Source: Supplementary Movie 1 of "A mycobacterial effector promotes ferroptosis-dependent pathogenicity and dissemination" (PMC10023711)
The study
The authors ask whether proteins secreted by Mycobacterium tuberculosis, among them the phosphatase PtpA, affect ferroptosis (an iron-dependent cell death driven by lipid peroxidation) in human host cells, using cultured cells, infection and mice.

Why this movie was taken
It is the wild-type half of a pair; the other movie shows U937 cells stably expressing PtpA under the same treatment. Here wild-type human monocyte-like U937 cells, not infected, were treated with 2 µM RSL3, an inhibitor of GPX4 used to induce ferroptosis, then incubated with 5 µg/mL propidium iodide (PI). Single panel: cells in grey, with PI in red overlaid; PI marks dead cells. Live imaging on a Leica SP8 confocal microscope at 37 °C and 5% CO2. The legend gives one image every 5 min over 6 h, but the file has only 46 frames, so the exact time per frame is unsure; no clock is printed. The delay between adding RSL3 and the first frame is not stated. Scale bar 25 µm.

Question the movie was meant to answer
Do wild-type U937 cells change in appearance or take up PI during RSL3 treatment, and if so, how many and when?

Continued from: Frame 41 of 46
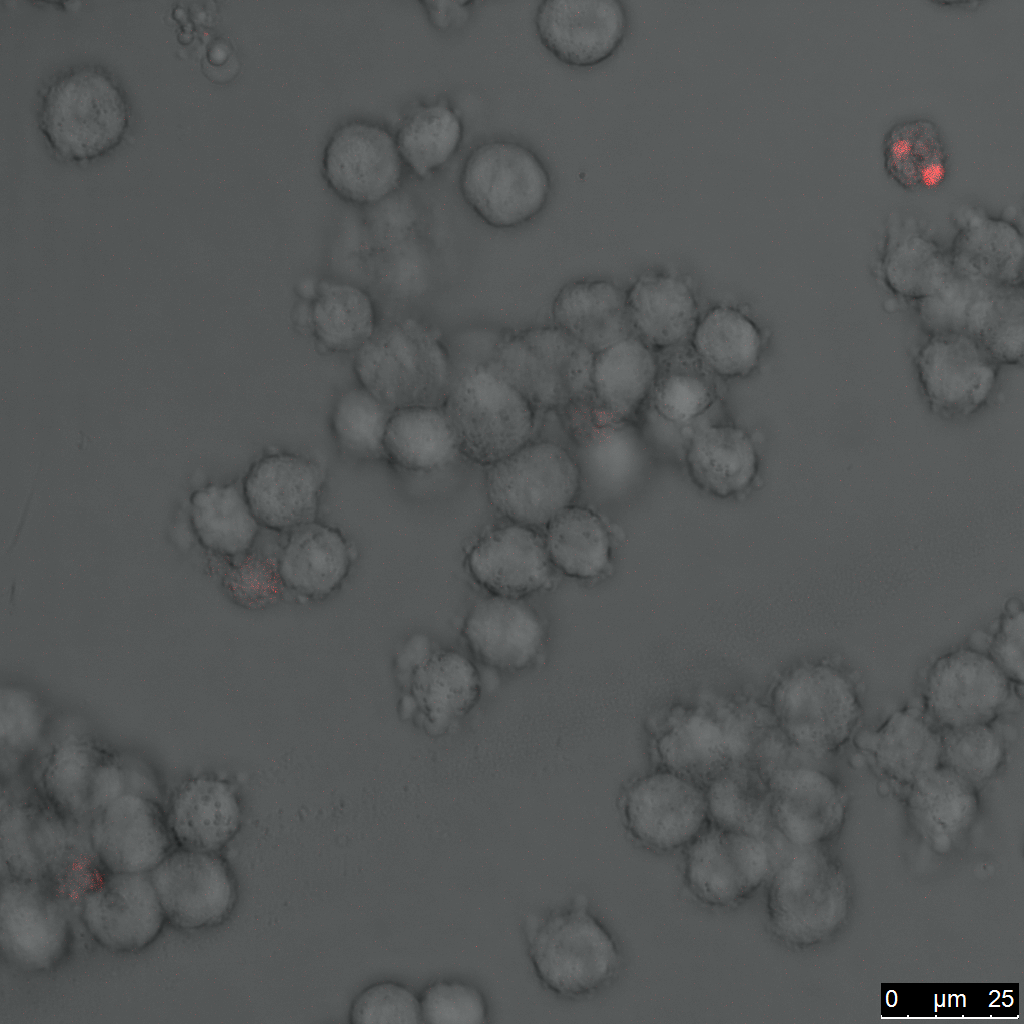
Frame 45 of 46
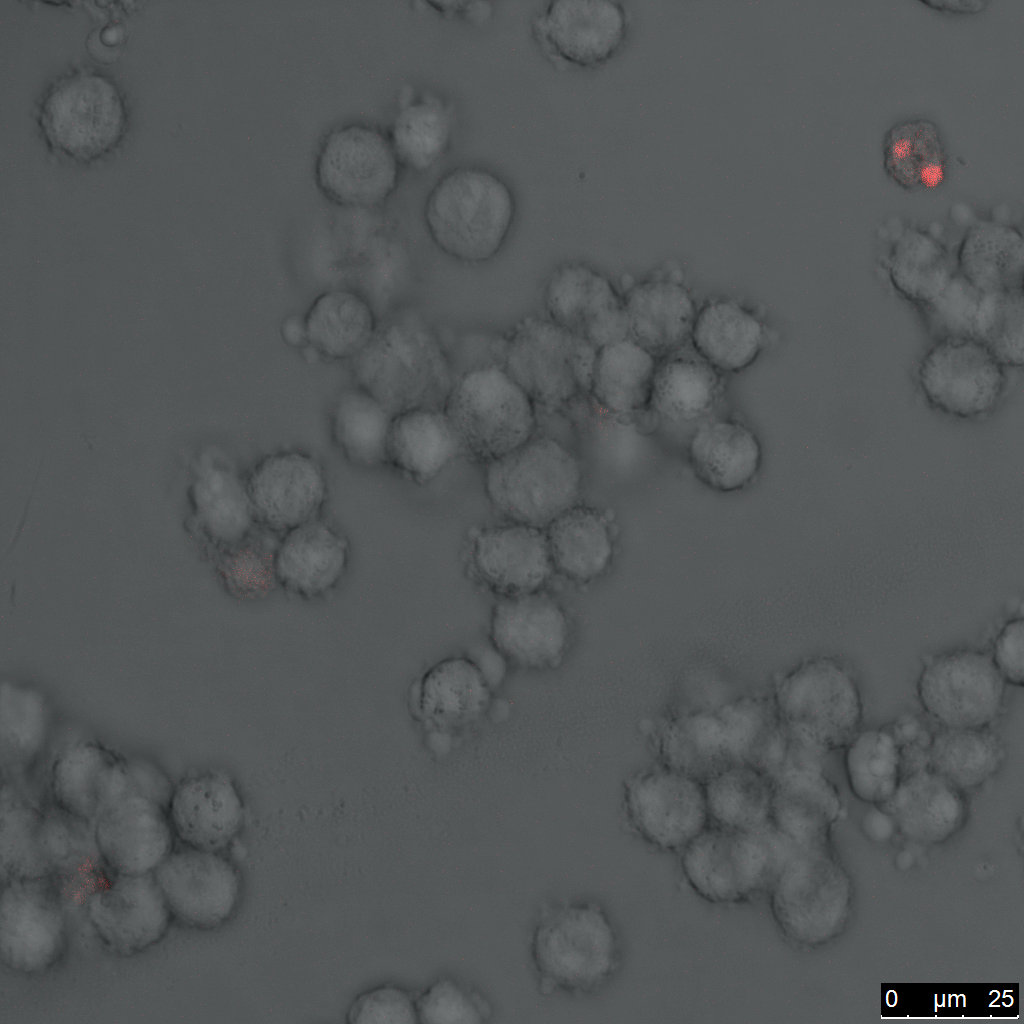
Two U937 cells now look seriously disturbed, roughly 220 to 350 minutes into the recording, while the rest still keep PI out. In the granular cell beneath the upper trio, the weak PI signal has become stronger and remains patchy, so its membrane has probably become permeable. The signal is still far below that of the other dead bodies, partly because the cell is out of focus.

The ragged left cell of the group of four on the right gave way to a smooth, compact sphere, about 11 µm across where the intact cell had been about 14, with a cluster of vesicles beside it, then to a small, lumpy oval with round vesicles nearby. It may be shrinking and shedding membrane, as in early apoptosis, or it may be a contracted cell with extreme, still reversible blebs; crowding makes it hard to assign every vesicle. Without PI entry it cannot be counted as dead.

The lowest chain cell has lost its broad lobes and rounded up, though blebs remain, so even wide membrane lifting can be reversed. PI exclusion by most cells shows that RSL3 has not caused widespread rupture here; GPX4 activity and lipid peroxidation remain unmeasured.

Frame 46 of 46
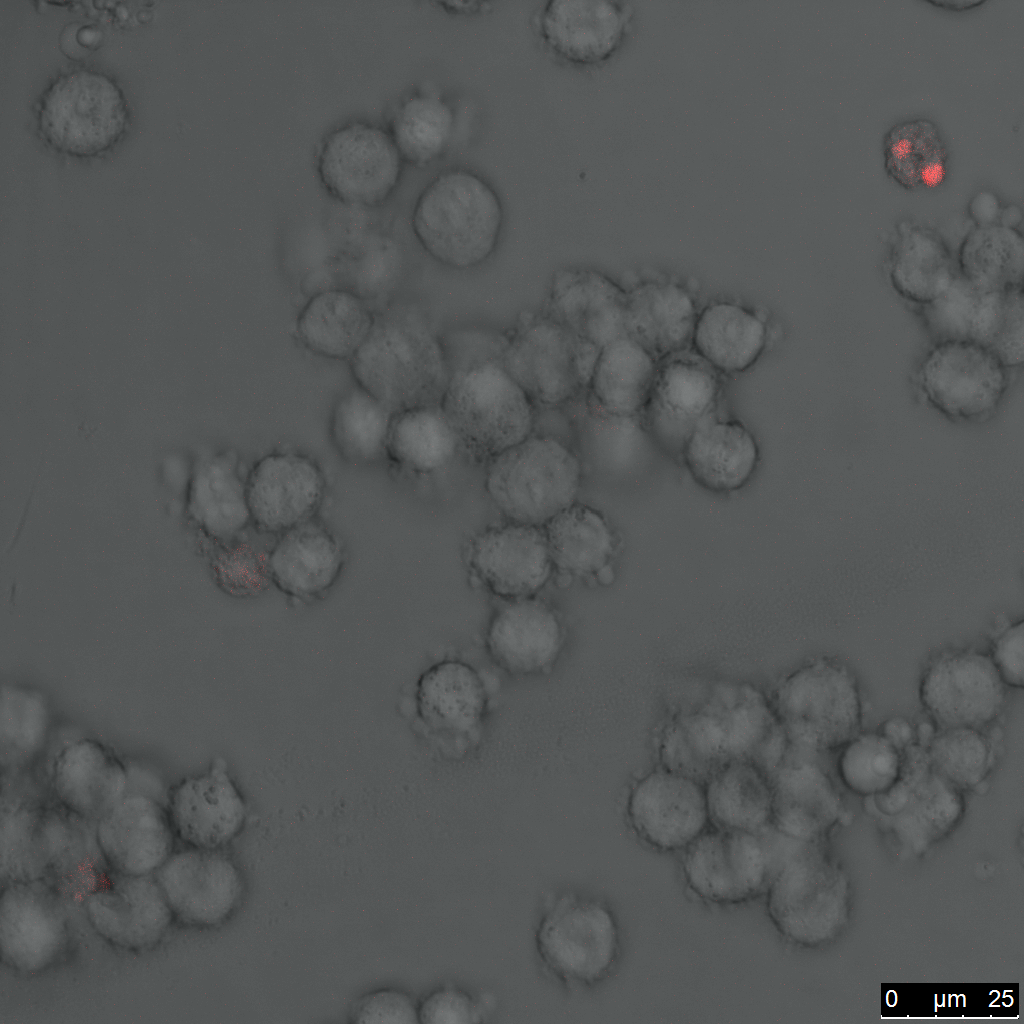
Most wild-type U937 cells end the recording with their membrane barrier intact, about 225 to 360 minutes in. PI lies in bodies already marked and, weakly, in the granular cell beneath the upper trio. In this last interval, the left cell of the group of four on the right, which had become a lumpy oval, is again a smooth, compact sphere excluding PI. Its membrane still holds, but it has not regained its former size and vesicles stay beside it. Apoptotic cells can also alternate between blebbed and rounded forms before they leak, so its fate is open. Its lower neighbour has become ragged. The leftmost cell of the central clump has lost its large side bleb, while a cell in the chain has gained round ones, so cortical actin and myosin are probably still driving bleb turnover.

Over the whole movie, then, most cells change shape repeatedly without leaking. The exceptions are the ballooned cell that filled with PI and later drifted away, and probably this one granular resident. Effective lipid repair, resistance or slow drug action could each explain why the others survive; comparison with PtpA-expressing cells would test whether PtpA changes that sensitivity.

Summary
U937 cells grow as loose spheres in suspension. GPX4 normally detoxifies lipid peroxides in their membranes, so RSL3 should let peroxides accumulate until membranes fail and PI enters. At the start, most cells excluded PI; an isolated dead cell with compact stained bodies and three fainter bodies in or beside clumps were already marked. One further cell was already dying: its contents had collapsed to one side of a clear membrane balloon, with almost no PI.

Through about 60–95 min (frame 13), living cells changed shape and blebbed, and several recovered smooth outlines. At about 100–170 min (frames 21–22), the ballooned cell's PI began to climb steeply, reaching more than five times its earlier level by frame 35 before it drifted away. By about 145–230 min (frame 30), more cells carried large, round blebs, but these later retracted or moved between cells, probably because actin and myosin kept rebuilding the cortex.

The large cell beneath the upper trio slowly lost its outline, became granular and, from about 185–295 min (frame 38), gained a weak, patchy PI signal that grew to the end. By about 225–360 min (frame 46), the other residents in focus still excluded PI.

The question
Wild-type cells do change appearance: compare frames 1 and 13 with 30, 41 and 46, where blebs become coarser and more widespread, yet mostly reversible. PI uptake is rare. Among roughly 60 cells, one already ballooned cell clearly took up PI (steeply from frames 21–22), and one resident probably did so weakly (from frame 38). The other stained bodies were already marked or drifted in.

In the companion movie of PtpA-expressing cells, at least four residents gained PI, some after swelling and losing contrast and with a nucleus that then stained brightly. That is more death than here, but it is one field each. The movie cannot show whether GPX4 was blocked, whether the blebbing or deaths are due to RSL3, or whether more death comes later, because it lacks an untreated control, a peroxidation readout and exact timing. RSL3's direct target is also disputed: in one study it did not inhibit purified GPX4 but did inhibit TXNRD1 (PMC10149367).

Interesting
1. The ballooned cell stays swollen for at least 20 frames before PI rises (frames 1–35). In ferroptotic macrophages, swelling precedes dye entry, which depends largely on NINJ1 (PMC10987646); late apoptotic cells also permeabilise through NINJ1 (PMC10657445). I am confident of the order, not the death type. Ferrostatin-1, a caspase inhibitor and NINJ1 loss would separate these.

2. The large cell beneath the upper trio fades to a granular form (frames 18–36) and then gains faint PI (frames 38–46). Similar fading comes before nuclear staining in the PtpA movie, so I favour slow lytic death, with loss of focus making the dye look dimmer. Confidence is moderate because no bright nucleus appears. Z-stacks with a cytosolic dye and longer imaging would decide.

3. The left cell of the right-hand group of four alternates between a compact sphere and a ragged, blebbed form, with vesicles beside it and no PI (frames 40–46). This could be early apoptosis, membrane shedding for repair, as ESCRT-III does in ferroptosis (PMC8167089), or contraction. Confidence is low because crowding obscures vesicle origin. Annexin V, a caspase reporter and an ESCRT-III reporter would separate these.

4. Blebs become coarser but reverse, notably on the lowest chain cell (frames 30, 41, 46). Peroxidation may loosen membrane–cortex attachment, or this may be normal contractility. Vehicle and ferrostatin-1 controls, a lipid-peroxidation probe and a myosin inhibitor would test it.

